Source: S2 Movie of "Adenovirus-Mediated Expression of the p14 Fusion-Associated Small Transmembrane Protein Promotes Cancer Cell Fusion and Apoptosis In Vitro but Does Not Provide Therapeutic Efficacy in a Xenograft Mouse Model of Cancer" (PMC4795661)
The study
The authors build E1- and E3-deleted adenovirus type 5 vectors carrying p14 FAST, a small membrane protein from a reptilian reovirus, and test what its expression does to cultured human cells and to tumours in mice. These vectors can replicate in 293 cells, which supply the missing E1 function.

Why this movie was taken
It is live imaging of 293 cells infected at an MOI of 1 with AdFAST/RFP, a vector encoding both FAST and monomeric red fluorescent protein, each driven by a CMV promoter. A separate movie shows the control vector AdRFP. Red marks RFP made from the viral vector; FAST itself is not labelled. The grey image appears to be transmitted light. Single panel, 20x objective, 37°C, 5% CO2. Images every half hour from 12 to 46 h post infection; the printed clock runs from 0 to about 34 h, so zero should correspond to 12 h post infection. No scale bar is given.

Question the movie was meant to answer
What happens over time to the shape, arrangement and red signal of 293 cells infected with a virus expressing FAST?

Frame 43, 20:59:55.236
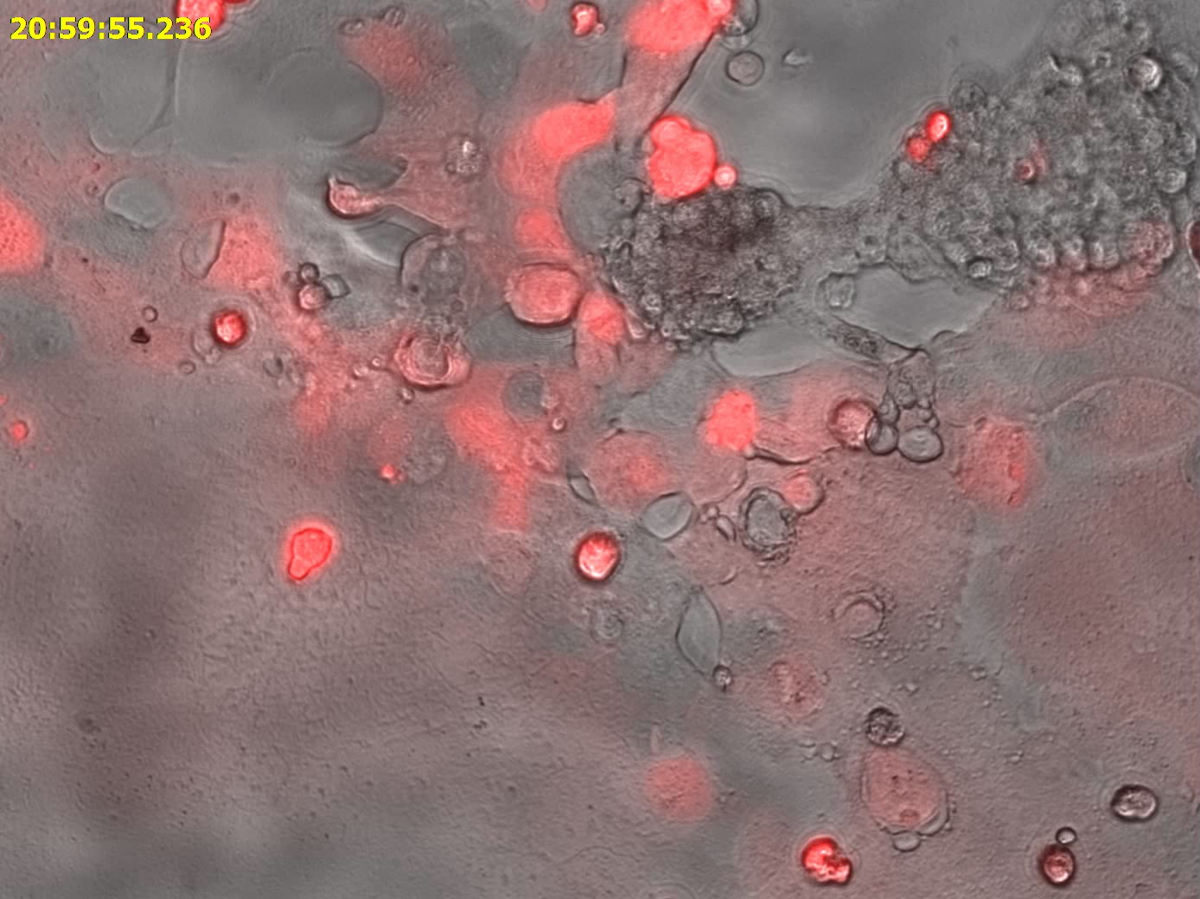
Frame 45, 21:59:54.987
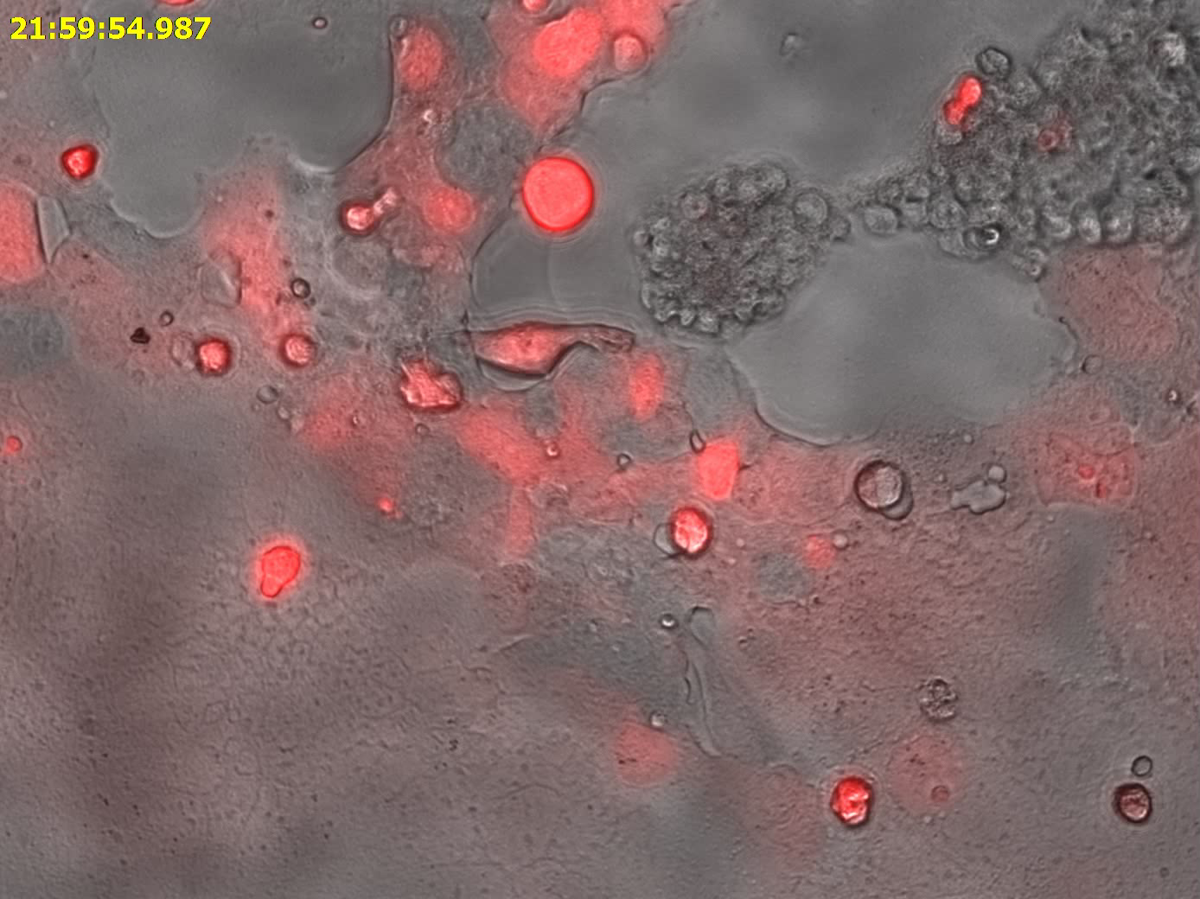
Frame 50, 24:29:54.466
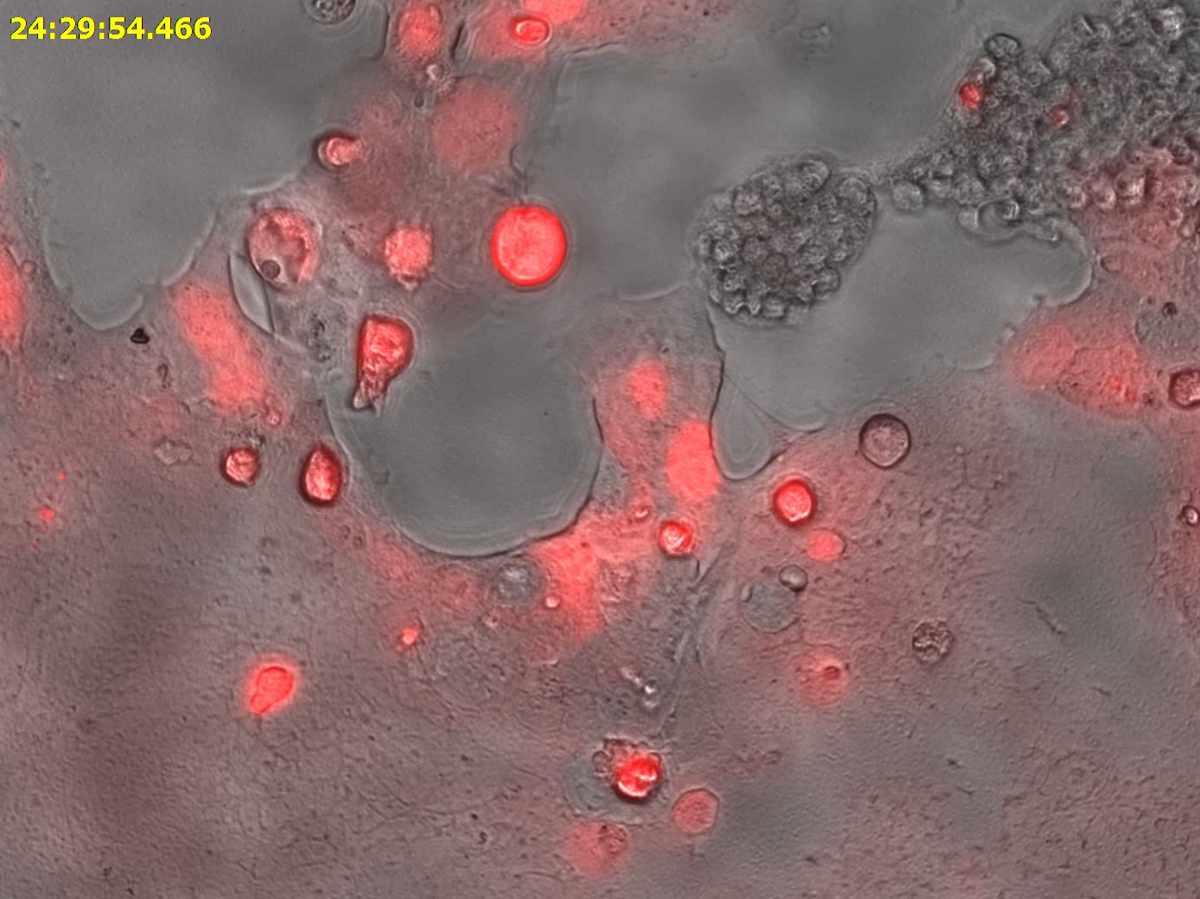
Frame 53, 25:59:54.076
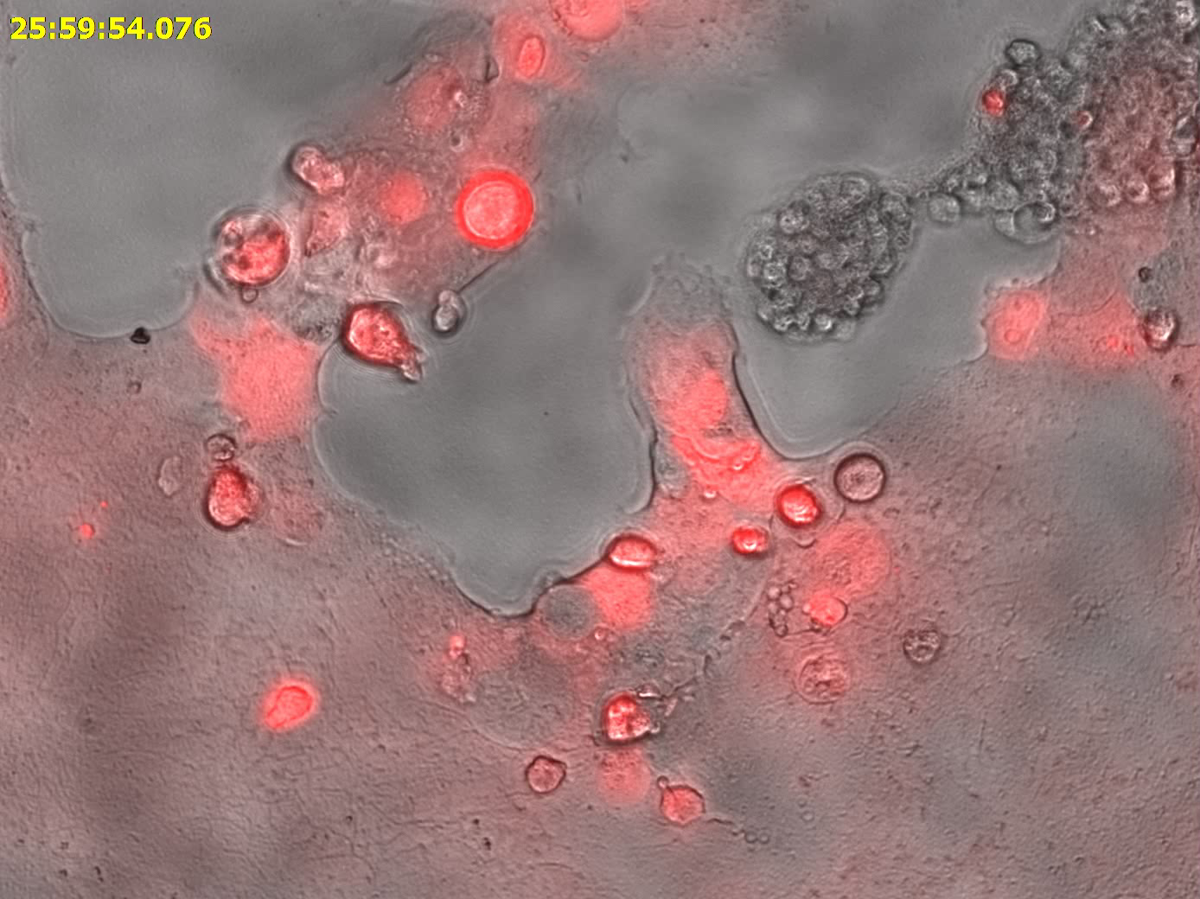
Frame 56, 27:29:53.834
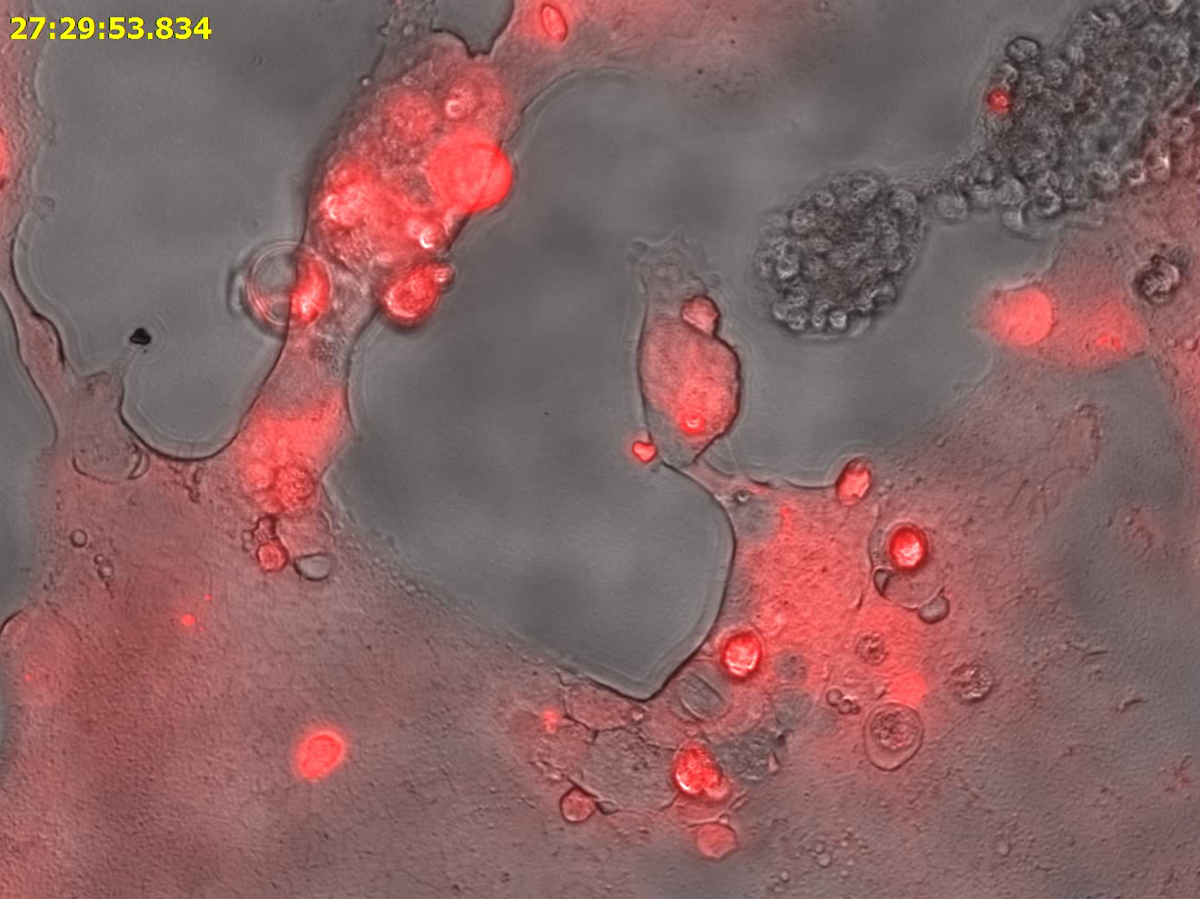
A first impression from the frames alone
Two end states of collapsed sheet: frozen, grape-like RFP-poor masses and smooth RFP-rich droplets that keep moving. Seen: the granular masses are packed with many small round units and hardly change shape for about 12 h, while RFP-rich bodies round up, bleb and roll in the same dish. The notes call the masses dead. What the round units are is unexplained: they could be blebs on one collapsed syncytium, individual dead cells that never fused, or clustered nuclei. The fates may depend on whether contraction occurs before or after membrane integrity is lost, with a dead patch fixed in its blebbed shape and a living one rounding under cortical tension. This is inference.

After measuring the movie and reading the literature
Some fused-cell sheets fade, others ball up
In one field of virus-fused human cells, two of two large patches turned grainy, lost most of their red protein within about two hours and later set almost still, while four of four red bodies followed at the end stayed red, rounding up or tumbling nearby.

What is missing comes first. There is no viability dye, nuclear or membrane label and no second FAST movie, so leakage, cause of death and the nature of the round units are untested. My red-budget test did not favour release in the first half hour.

The two kinds of body are real. Neither grainy mass began as a visible heap of round cells. The upper right is smooth, faint pink sheet at frame 41 and grainy at 42, with texture rising from 7.2 to 16.3; its median red then falls from 11 to 3.5. The central patch is flat and clearly red at 42, grainy at 43-44, and by 46 has lost about 88% of its red at similar area, while the sheet below reddens. So 2 of 2 large masses lost red as they became grainy, and bleaching or exposure is excluded. Of the red bodies, 4 of 4 kept their mean red over frames 63-69; the largest rounded from circularity 0.43 to 0.82.

The best reading, about 0.6, is that two regions of fused sheet lost membrane integrity and leaked RFP, while others stayed sealed and contracted. The main rival, about 0.25, is sideways movement of RFP. Between frames 42 and 43 the losses were matched by gains in adjoining boxes, and the surrounding window stayed at 13,720 to 13,690 thousand; only afterwards did it fall, by 15% at frame 46. That later fall favours release but could include sheet leaving the window.

'Hardly change for 12 h' needs correcting: the masses compact and are dragged for 6-7 h and are near-still for about 5.5 h. The proposed rule, leak first or contraction first, fits the order seen but is not tested, and red bodies may lyse after the movie ends.

The AdRFP control shows neither body by eye; my mask could not test it. The source paper reports the spheres and A549 LDH release and caspase-3, but not red loss or two fates in what I read; Figs 1-4 and S1 were viewed. The nearest paper, PMC11770199, already reports p14 syncytia shrinking, carrying vesicles and dying by apoptosis and pyroptosis; PMC8384103 shows rupture of spike syncytia. What is left is a side-by-side contrast of neighbouring regions in one field: a modest new case of known syncytial death.

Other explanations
1. RFP pulled or drained sideways into neighbouring fused sheet, with grainy remains left behind (about 0.25, raised after). FOR: nearby boxes gained what the masses lost from f42 to f43; the sheet below rose from 35 to 58. AGAINST: that sheet was already rising from f38 (17 to 40 by f42), and the window total fell over f44-46.
2. Unfused or poorly transduced cells: about 0.08 for the central mass, about 0.25 for the upper right. FOR: the upper-right sheet was dim (about 10), and a few units are bright red single cells. AGAINST: no cell outlines before f42; three-fold fall in median red; central patch clearly red beforehand.
3. Upper sheet peeled off and exposed cells below (about 0.15, can overlap 1). FOR: gaps tear open at f41-43; depth not resolved. AGAINST: the central patch is still flat at f42 and the same place is grainy at f43.
4. Units are only blebs of one body (about 0.2) or whole single cells (about 0.25), versus nuclei with cytoplasm (about 0.55). Not decidable in transmitted light.
5. Focus, exposure or bleaching (under 0.03): neighbours brighten in the same frames and cell-free background is steady.

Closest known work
Nearest: PMC11770199 (opened by passages). p14 syncytia enlarge, shrink and die by apoptosis and pyroptosis; vesicles accumulate on them, GSDME is cleaved, caspase inhibition slows shrinkage and lysis. Same fusogen, shrinkage and membrane disruption. Differs: plasmid in cancer lines; passages read do not contrast neighbouring red-losing and red-keeping regions. Left as new: that side-by-side contrast and its order, in one field.
PMC8384103 (opened): spike/ACE2 syncytia bubble and rupture with LDH release via caspase-9/3 and GSDME, with a movie. Different fusogen; no two-fate comparison.
PMC4795661 (source, opened): spheres in 293; LDH release and caspase-3 in A549.
PMC5095592 (passages) and PMC11594305 (passages): FAST-induced death and membrane leak, no matching imaging in passages read.
Salsman et al. (source reference 14): caspase-dependent leak after FAST fusion, known only through these citations; title search did not return it.

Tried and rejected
Red budget as proof of release: does not prove it, since losses and nearby gains balance from f42 to f43. Counting tiles: of 141 tiles with red above 8 at f42, 29 fell by 60% or more by f46 and 58 rose, but the 29 include newly bare gaps and moved cells, so this is not specific to grainy areas. Granular mask as a control test: marks the ordinary control monolayer. Whole-field red and saturation alone: confounded by sheet leaving the field. Templates from f69 matched to all frames: failed before about f53, replaced by chained matching. Speck as drift marker: often lost its lock. Upper-right red after f47: contaminated by a neighbour moving in. Dye gain in droplets: saturated. Pale balloon collapsing at f60-61: seen only, not counted as a grainy mass. Counting units as nuclei: not attempted, edges too ambiguous.

